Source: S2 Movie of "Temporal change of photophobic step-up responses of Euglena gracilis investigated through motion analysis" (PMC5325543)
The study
The authors confine small groups of Euglena gracilis (Z strain, grown in Cramer-Myers medium under weak light) in a closed round micro-chamber, 2.49 mm wide and 140 µm deep. They film the swimming for several hours while alternating whole-chamber blue pulses (experiment A) with a blue checkerboard pattern (experiment B).

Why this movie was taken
It shows part of the fourth experiment A on one group of cells. Strong blue light (20 mW/cm2) comes from below over the whole chamber, 32 s on and 32 s off; constant red light is used for viewing. By the paper's timing, the first pulse should start near 230 s (03:50), inferred from a later pulse. These are processed trace images, not raw video: frames are differentiated, thresholded and superimposed, so short coloured marks show recent movement. White is probably the newest position (inferred from the figure colours). The grey circle should be the chamber edge. Printed: clock (min:s, 03:14 to 05:48) and frame number; about 1.3 s per frame. No scale bar.

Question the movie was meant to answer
How do the cells swim with and without blue light at this stage of the series?

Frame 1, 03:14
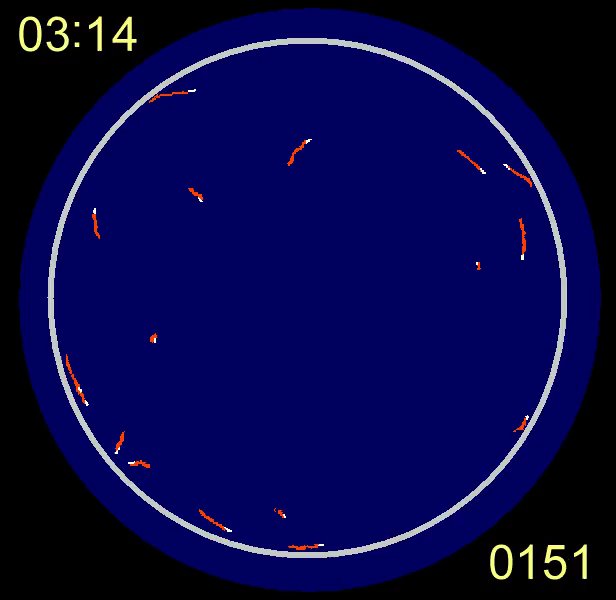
The system is a small group of Euglena gracilis, single-celled photosynthetic flagellates sharing a shallow, closed pool. From other work, each cell pulls itself forward with one emergent flagellum while rolling about its long axis. A photoreceptor swelling at the flagellar base contains photoactivated adenylyl cyclase, a flavoprotein that makes cAMP in blue light. A sudden rise in blue light changes the flagellar beat, so the cell turns or tumbles instead of cruising; the eyespot, by shading the receptor as the cell rolls, is thought to help it sense light direction. Uniform light from below offers no brighter or darker region to reach by swimming sideways, so the pulses probe how the cells change their swimming itself.

By the inferred timing, the cells are still about half a minute from the first pulse, under red light that this receptor hardly absorbs. Most are cruising: of about 16 traces, most are long and nearly straight, with headings in many directions, so no shared steering is evident. Many cells lie near the wall, and one bent track suggests a cell that met it and turned along it. Probably straight swimmers collect there because the wall deflects them. A few short traces could be slow, turning or vertically swimming cells; motionless cells would be invisible here.

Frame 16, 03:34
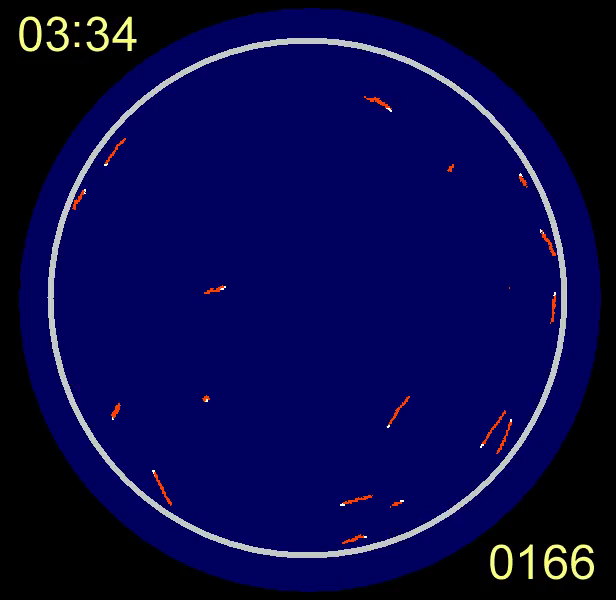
The cells keep cruising in the dark (red-light) baseline, with the first pulse still to come. Most traces stay long and fairly straight with mixed headings, and nothing turns in synchrony, so no common stimulus is evident. Taking the ring as 2.49 mm wide, one cell near the wall covers roughly 100 µm/s, consistent with sustained flagellar propulsion.

The wall guides cells without holding them: some track along it, while one appears to leave and curve into the interior, passing an oncoming cell with no obvious deflection. Probably contact and hydrodynamic forces redirect cells here, without any light signal.

One interior cell makes short traces throughout, drifting only about 20 µm/s along a gently curving path. A chamber 140 µm deep cannot hide 20 s of uninterrupted vertical cruising, so this cell is genuinely slow or repeatedly turning, perhaps from a weaker or altered beat. Such individual variation must be separated from any later blue-light response.

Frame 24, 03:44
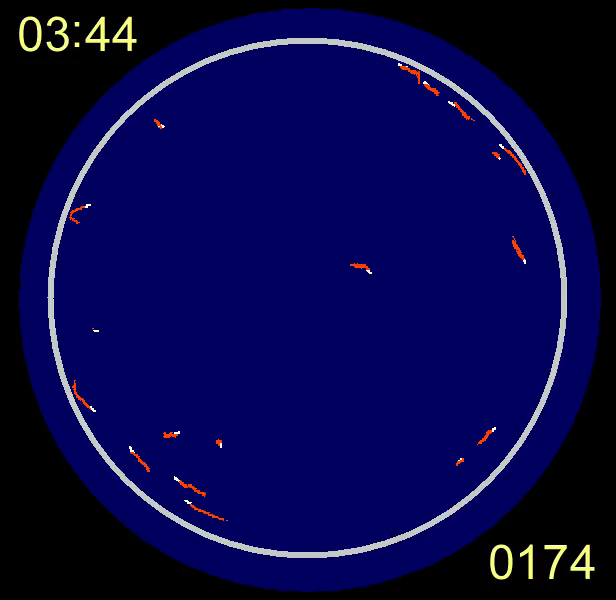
The cells are still cruising in the red-light baseline, and the wall now shows more clearly how it redirects them. One cell leaves it, cuts a nearly straight chord through the interior, and meets it again with a sharp bend into travel along the wall. On the opposite side, another cell reaches the wall and hooks back inward, so contact can produce either outcome. Probably the approach angle, rolling and flagellar contact decide which.

Several cells follow one another along the wall in one rotational sense, while a group across the chamber circulates the opposite way. This argues against a shared flow or light cue and suggests local guidance.

Another cell crosses open water at about 95 µm/s, close to the earlier wall-cell estimate. The slow cell persists at about 20 µm/s, and another makes short, hooked traces away from the wall. Isolated turns therefore belong to the baseline; a blue response should stand out by its synchrony.

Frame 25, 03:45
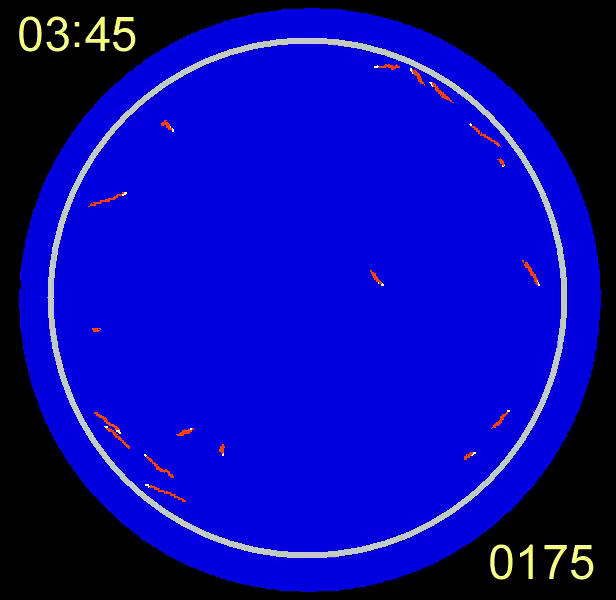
The cells have probably just entered the first blue pulse: the whole chamber field brightens between these frames, a few seconds earlier than the paper's timing implied. Their swimming has not yet changed together. The cell that hooked off the wall now runs straight inward at roughly 145 µm/s, and wall-associated cells still make long, directed traces in both rotational senses. Two of them pass closely in opposite directions without obvious deflection. The interior cell that was already bending continues its turn, and the slow cells remain slow.

Each trace spans about 1.3 s, so much of this motion may predate the light. In other work, blue light raises cAMP in these cells within about 0.1 s (PMC13024336), and step-up turning can follow within about a second. The cells' traces therefore probably still record mostly dark swimming. The next frames should show whether straight runs give way to synchronous turning.

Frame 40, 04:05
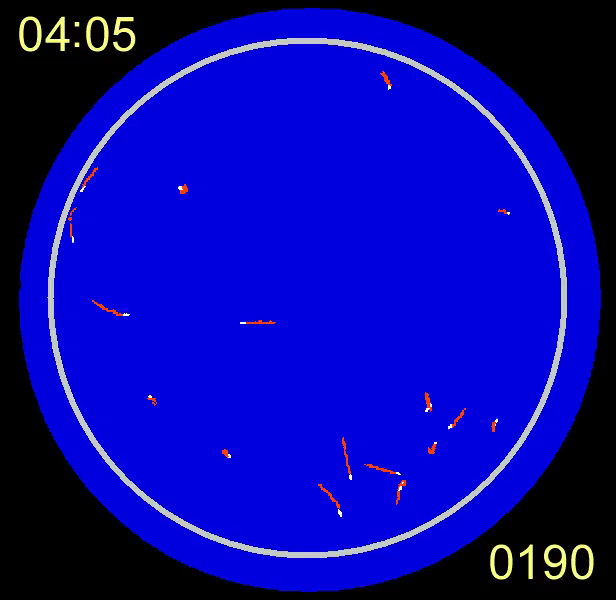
The cells answer the step-up in blue together, but only for a moment. At 03:47, about 1-3 s after the field brightened, the median distance swum in one 1.3 s interval falls from about 90 to 30 µm, and more than half of the cells make short, knotted or sharply bent traces. The one running inward from the wall swings through a V; an interior swimmer pauses, then resumes its heading. By 03:48 the typical trace is long again. In other work this step-up turn needs the photoactivated cyclase (PMC13024336). Probably cAMP switched the flagellar beat to turning, and most beats then adapted within a second or two.

Over the next 20 s the responses become individual, and many cells give up the wall. Three neighbours following it turn inward roughly 5-8 s after the field brightened, then cross the chamber at about 110-150 µm/s. On the far side one wall cell peels off while another turns in place for about 9 s. Two others continue along the wall, so leaving it is not obligatory.

The slow cell, which had drifted at about 20 µm/s, now stays almost on one spot (about 1-3 µm/s net). Sensitivity to sustained blue therefore seems to differ between cells.

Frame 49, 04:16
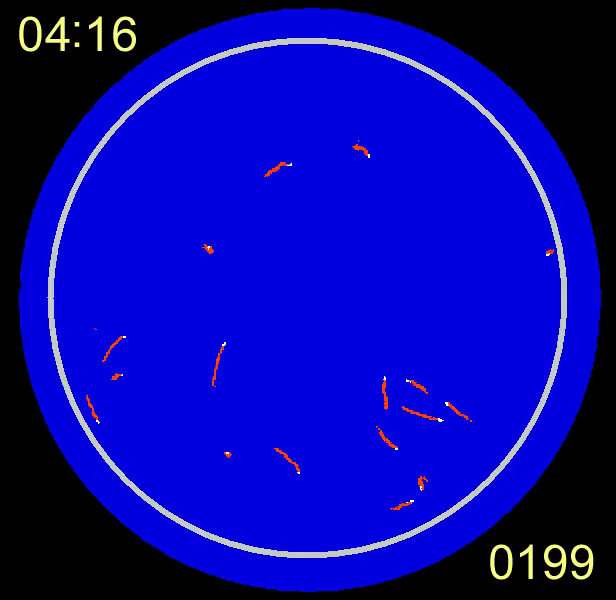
By the end of the pulse (about 31 s after the field brightened, so close to the expected switch-off), strong blue light has not stopped most cells from swimming forward. One crosses the chamber almost straight at about 140 µm/s, and another runs inward at about 160 µm/s, at least as fast as the baseline cruisers. In the crowded region near the wall, mostly short traces have given way to longer ones. Sustained propulsion this late, after the brief shared turn at onset, fits adaptation somewhere between the cyclase and the flagellar beat; these frames cannot say at which step.

Steering remains individual. One cell bends through a U-turn over about 10 s, and another loops within a small patch; the slow cell is still held on its spot. Two swimmers meet the wall and return inward within seconds, while the leader of a wall-following pair apparently hooks away and its follower continues. Fewer cells now hug the wall than before the pulse. Probably blue makes their paths curve more, weakening wall guidance, though steep approach angles could do the same.

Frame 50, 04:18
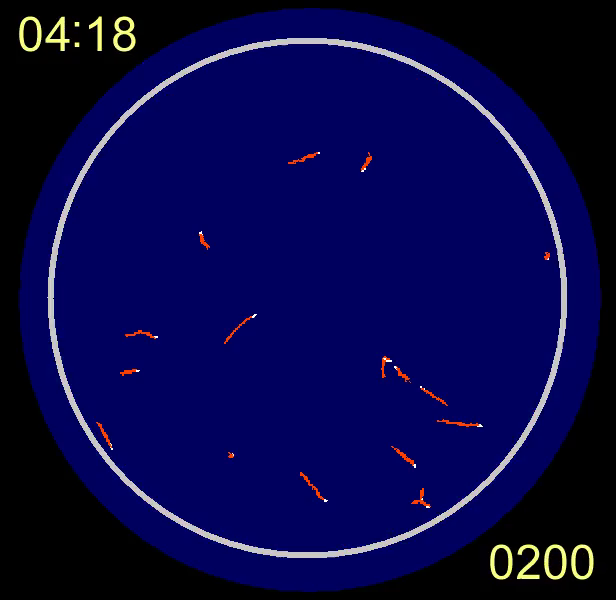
The cells have just lost the blue light: the chamber field darkens, about 33 s after it brightened. That matches the 32 s pulse and supports placing the onset near 03:45. Unlike the step-up, the loss brings no shared turn yet. Cells already cruising mostly keep their headings, including a wall-follower at about 110 µm/s and an interior cell near 165 µm/s.

The changes are individual. A cell that had been looping in one patch now moves off at roughly 65 µm/s, and another slow cell near the wall lengthens its path. One cell hooks sharply just as another approaches within about a body length, so either a close encounter or a step-down turn could explain it. Two tracks also meet near the wall.

In other work, Euglena's step-down turn survives, though weakly, when the photoactivated cyclase is knocked down, and cAMP returns to dark levels within about a second of darkness (PMC13024336). Here the enzyme should now stop being driven; anything slower than that probably lies downstream of cAMP. Because this 1.3 s interval may straddle the switch-off, it cannot exclude a delayed response.

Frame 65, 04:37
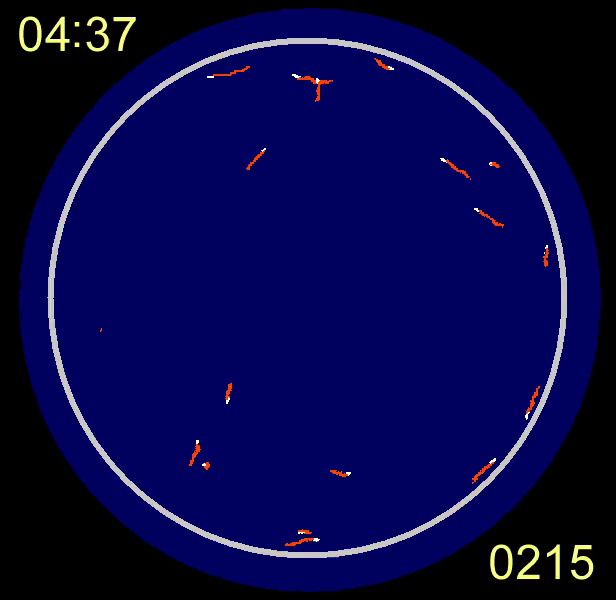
With the blue light off, the cells are gathering at the wall again. Only about a fifth were near it when the field darkened; by 04:31 more than half are, and about half remain there now. No synchronous turn or stop follows the switch-off, but compact, turning traces become rarer within about 5 s: roughly one in seven, against more than a third late in the pulse. One fast cell runs almost straight across the chamber at about 160 µm/s and reaches the far wall around 9 s into darkness. Others meet the wall and follow it, mostly in one rotational sense; an oncoming wall-follower meets them and appears to pass and continue.

The return supports the idea that blue weakens wall guidance: probably the flagellar beat settles and straighter paths let contact trap cells again. Yet several were already heading outward at switch-off, so straight swimming alone could fill the wall in these seconds, and some cells also peel inward now, without blue.

The slow cell does track the light. It stays on its spot for about 8-9 s of darkness, then creeps on at about 12-15 µm/s. Probably a step downstream of cAMP, which clears faster in other work, releases its beat slowly. The next pulse, due near 04:49, can test whether cells leave the wall again.

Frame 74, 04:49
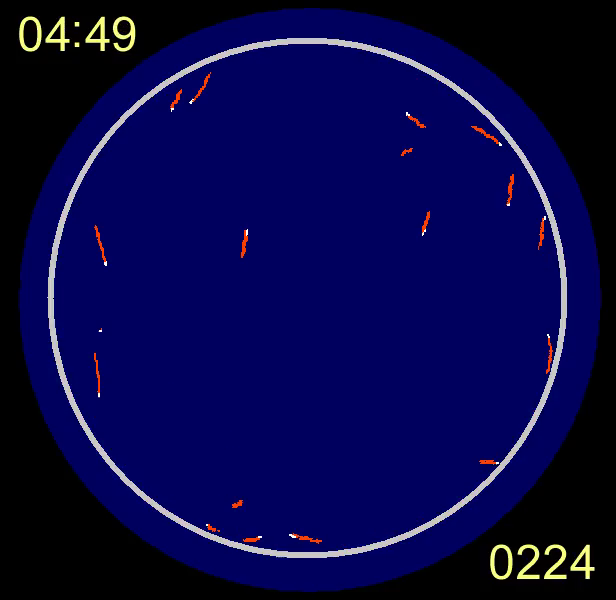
The cells finish the dark interval still cruising and gathered at the wall, with roughly two-thirds near it; the field has not brightened, so blue is not yet on. Most wall-followers circulate in one sense, and two that run in file along it reach 145-160 µm/s, at the fast end of this group. One cell going the other way passes two oncoming swimmers within about 5 s and keeps following the wall. Encounters therefore need not break wall guidance, which probably rests on repeated contact and nearly straight swimming rather than on one shared flow.

Slower swimming does not itself mean turning: one cell runs to the wall at only about 60 µm/s along a fairly straight path, while the familiar slow cell creeps on at 20 µm/s. Another barely shifts as a fast swimmer passes within about a body length, so it is probably attached or only rocking. This high wall occupancy gives a clear baseline for the next pulse, due within about a second.

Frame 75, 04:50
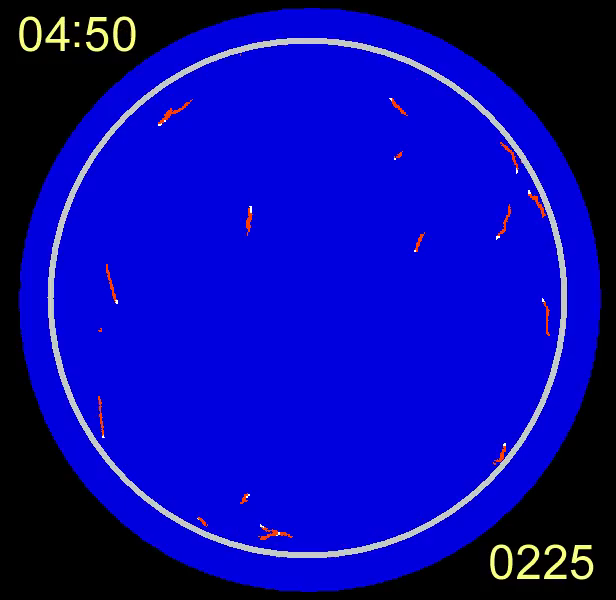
The cells have just entered the second blue pulse: the field brightens about 65 s after the first onset and 32 s after switch-off, matching the 64 s cycle. They show no shared stop or reversal yet. The two fast swimmers travelling in file near the wall continue almost straight at about 150 µm/s, and others hold their headings at roughly 70-130 µm/s.

The turns present look local. One cell that had been heading into the wall bends sharply and now follows it. Two oncoming wall-followers close to within about 110 µm, and one angles slightly inward. Elsewhere two cells meet head-on near the wall, their tracks crossing without an obvious stop. Wall contact or encounters could explain these bends without light.

Most of this 1.3 s interval may still be dark, as it seemed to be at the first onset, when the shared turn appeared only in the following interval. More than half of the cells are near the wall. The tests are therefore whether that brief turn recurs at once, and whether cells leave the wall over the next 5-8 s, as the three neighbours did in the first pulse.

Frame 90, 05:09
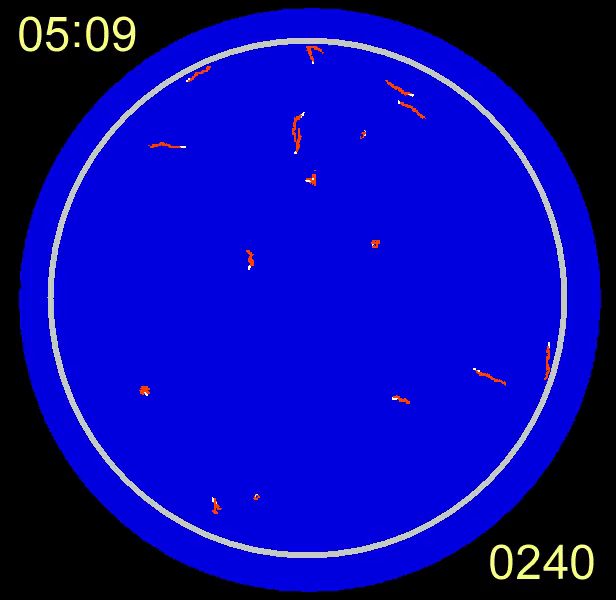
The cells repeat their brief shared turn at the second step-up. At 04:51, the interval after the field brightened, the median trace halves from about 145 to 70 µm, and more than half of the cells tighten into knots or kinks, near the wall and in the interior; by 04:52 long traces are back. The fast pair swimming in file only bends. A recurrence at the same delay ties the turn to blue light, through the cyclase and flagellar beat; most cells then regain propulsion within seconds.

The cells also leave the wall again: roughly 60% were near it around onset, only about a third are now, 19 s in. The fall is gradual. The pair's follower curves inward within about 3 s and crosses the interior, while the leader mostly keeps to the wall. Another cell leaves the opposite wall slowly, with short, kinked traces. This strengthens the idea that blue weakens wall guidance, though two pulses cannot exclude chance.

Many cells reach about 130 µm/s, but others do not recover forward swimming. An interior cell that was travelling at about 75 µm/s advances only about 200 µm over the next 16 s. In other work, strong light makes Euglena spin locally (PMC11588070); here, the turning beat probably persists only in some cells. One cell rebounds sharply from the wall, so contact still causes some turns.

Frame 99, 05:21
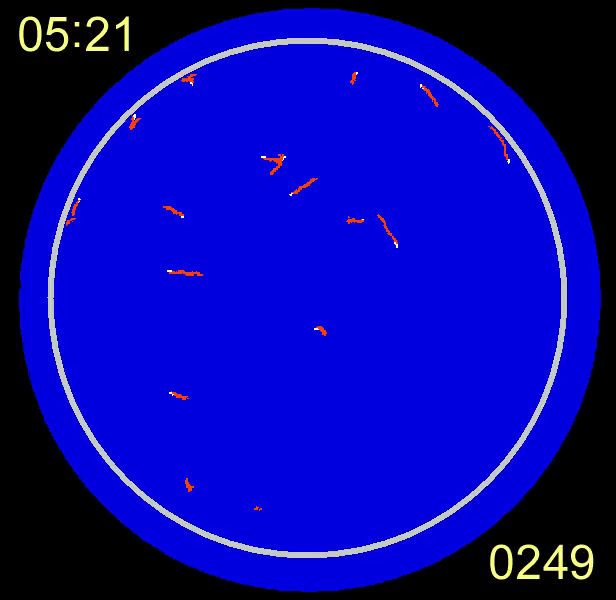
The cells end the second pulse, about 31 s after its onset, in the same mixed state as the first: propelled, but turning one by one. Wall occupancy has levelled off near a third, because arrivals now balance departures. One cell follows the wall, then drifts off it. A second reaches the wall, hooks inward, swims briefly beside the first, and then apparently turns back along the wall. Blue therefore does not repel cells from the wall; probably it shortens their stay by making paths less straight.

Response strength differs between cells under the same light. One crosses the interior almost straight, about 1.5 mm at roughly 130 µm/s, while the cell that began turning in place stays within a patch about 150 µm wide. Probably the straight swimmer has adapted or responds weakly, whereas the local turner keeps an altered beat. A near-stall at the wall and crossing tracks among interior cells leave contact as another cause of turning. Switch-off should follow within a second or two.

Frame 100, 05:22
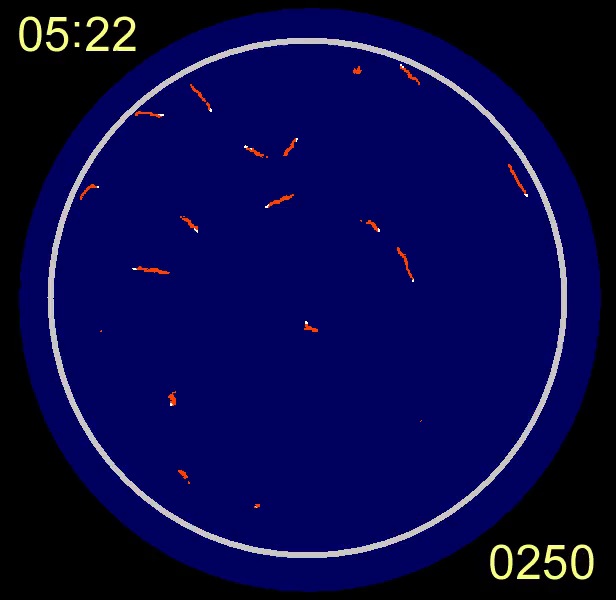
The cells have just lost the blue light again: the field darkens about 32 s after the second onset, and no shared stop or turn accompanies it. Fast swimmers hold their headings. The one that crossed the interior in blue continues at about 130 µm/s, another at roughly 140 µm/s, and a cell converging on the wall matches them.

The turning is local. Three neighbours at one stretch of wall all move inward, two of them speeding up from compact, hooked traces to about 105-120 µm/s. At least one was already pointing inward before the dark, so wall contact explains this as well as a step-down response. In the interior, one slow cell turns about 90° and another kinks; either could be a step-down turn, but similar turns occurred in blue.

In other work cAMP falls to dark levels within about a second (PMC13024336), so any altered beats that outlast this interval probably reflect slower steps downstream. These departures run against an immediate restoration of wall guidance, so the test is whether cells regather over roughly the next 10 s, as after the first pulse.

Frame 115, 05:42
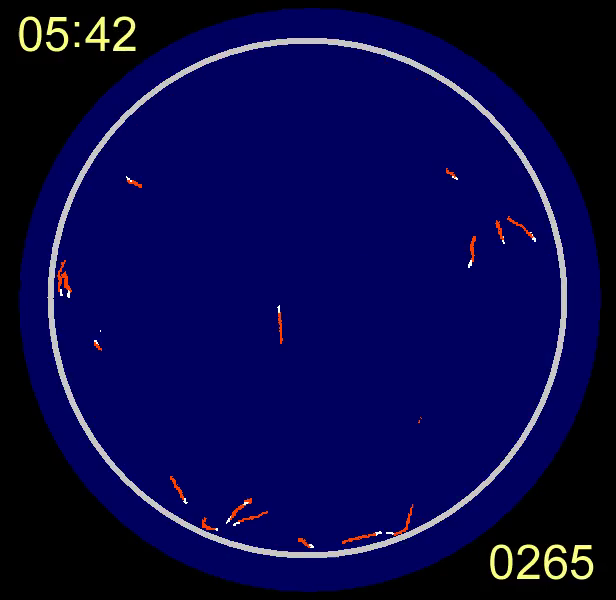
The cells regather near the wall in the dark for a second time, but less steadily than after the first pulse: about a third were near it at switch-off and roughly half 9-12 s later, then only about a third at 05:38-05:39 before more than half are back now. Slower regathering still fits a link between blue and weaker wall guidance, though travel time across the pool could set the pace.

Two slow cells that made compact, turning traces at switch-off now swim almost straight at about 55-60 µm/s; one reaches the wall and turns along it. Probably their flagellar beat is relaxing over seconds, downstream of the faster fall in cAMP, which would restore directed swimming without full speed. Another, almost stationary in blue, at first only creeps on at about 10 µm/s, so recovery differs between cells.

Guidance remains imperfect. One fast swimmer touches the wall, turns inward and crosses the interior at about 135 µm/s. Three cells bunch near the wall, then separate on different headings, so contact may turn them. A cell arriving from the interior has just turned along the wall, and is now within about a body length of an oncoming wall-follower.

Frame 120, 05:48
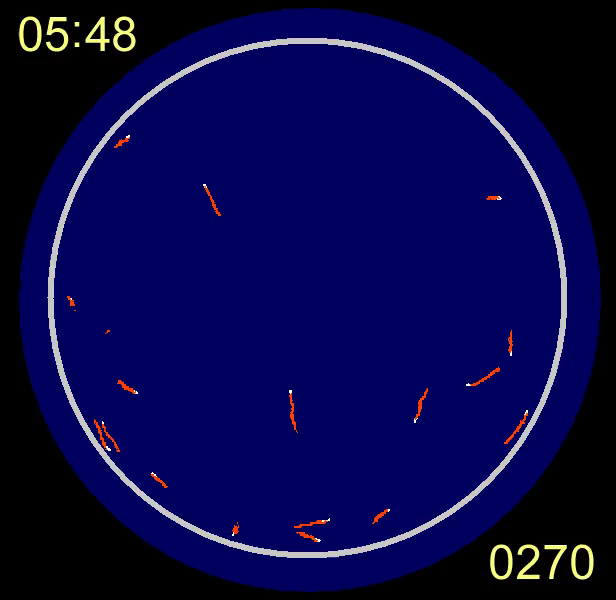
The cells end the movie cruising in the dark, about 26 s after switch-off, with a little over half near the wall and the next pulse still some 6 s away. Encounters there do not stop them. After the newcomer and the oncoming wall-follower meet, probably passing, one swims inward and the other keeps to the wall, both near 145 µm/s. The lower wall crowd also disperses in both directions.

Turning never disappears in the dark: another fast cell rebounds off the wall, and an interior swimmer, with no neighbour close by, swerves and slows to about 55 µm/s for one interval, then resumes near 120 µm/s. Probably its flagellar beat faltered spontaneously.

Across two cycles, then, each blue onset makes most cells turn or slow together for about one interval, after which the majority cruise on in the light. Blue probably also raises later individual turning and loosens wall guidance, but two pulses and few cells leave that part tentative.

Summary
Euglena cells pull themselves forward with one flagellum, and from other work a blue-sensitive cyclase at its base makes cAMP that alters the beat and turns the cell. Here, uniform light from below gives no sideways direction to follow, so the response appears as changed swimming. In the dark baseline (03:14-03:44), most of about 16 cells cruised at roughly 95-150 µm/s, many following the wall. Blue was on at about 03:45-04:18 and 04:50-05:22. One to three seconds after each onset (03:47, 04:51), more than half of the cells turned or slowed together, and the typical 1.3 s trace shrank to about half; most then swam on in blue. Over the next 10-20 s, individuals left the wall, hooked or turned in place, while others crossed the chamber at 110-160 µm/s. Neither switch-off brought a shared turn. Wall occupancy fell to about a quarter in the first pulse and a third in the second. It passed half within about 9 s of the first darkness; in the second it reached about half, dipped, and was above half again by 20 s. Probably the cells' beat adapts soon after the step-up, with extra turning persisting in some. The cells ended still cruising in the dark (05:48).

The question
Most cells swim forward in both conditions. In the dark they make mostly long, fairly straight runs and often follow the wall (03:14, 04:37, 04:49, 05:48). In blue they share a brief step-up turn of about one interval (03:47, 04:51); afterwards fast straight swimming persists in many (04:05, 04:16, 05:21), but compact or hooked traces are commoner than in the dark and fewer cells stay near the wall. Strong blue therefore synchronises this group only momentarily and does not arrest most of it. In the paper's companion movie of the first experiment A, by contrast, every visible cell turned on the spot throughout the first pulse and recovered over roughly 10 s of darkness. The response at this later stage is thus shortened, not absent. Adaptation across the series is the likely reason, though two movies cannot show when it arose or whether it lies in the cyclase or downstream. The traces also hide motionless cells and the flagellum.

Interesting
1. The cells left the wall in both pulses and regathered in both dark intervals. Blue may control how long wall contact traps a cell, rather than repelling it. Moderately sure of the pattern, unsure of the cause. Test: measure wall residence and path curvature over many cycles, including sham pulses, in controls and cells with the photoactivated cyclase knocked down.

2. Most cells recovered within seconds of the shared step-up turn, yet under the same light one crossed about 1.5 mm almost straight while another turned within about 150 µm (05:09-05:21). They may differ in adaptation, receptor content or flagellar state. Sure of the brief shared turn and of the difference. Test: track identified cells through repeated pulses and film their flagella.

3. One slow cell drifted at about 20 µm/s in the baseline, stayed almost on one spot through the first pulse and for 8-9 s after it, then crept on; it probably stalled again in the second pulse. It may have kept the on-the-spot response of the first experiment. In other work cAMP clears within about a second (PMC13024336), so a slower downstream step probably sets the delay. Sure for the first pulse; identity in the second is less certain. Test: high-speed imaging of such cells with a cAMP or kinase reporter.

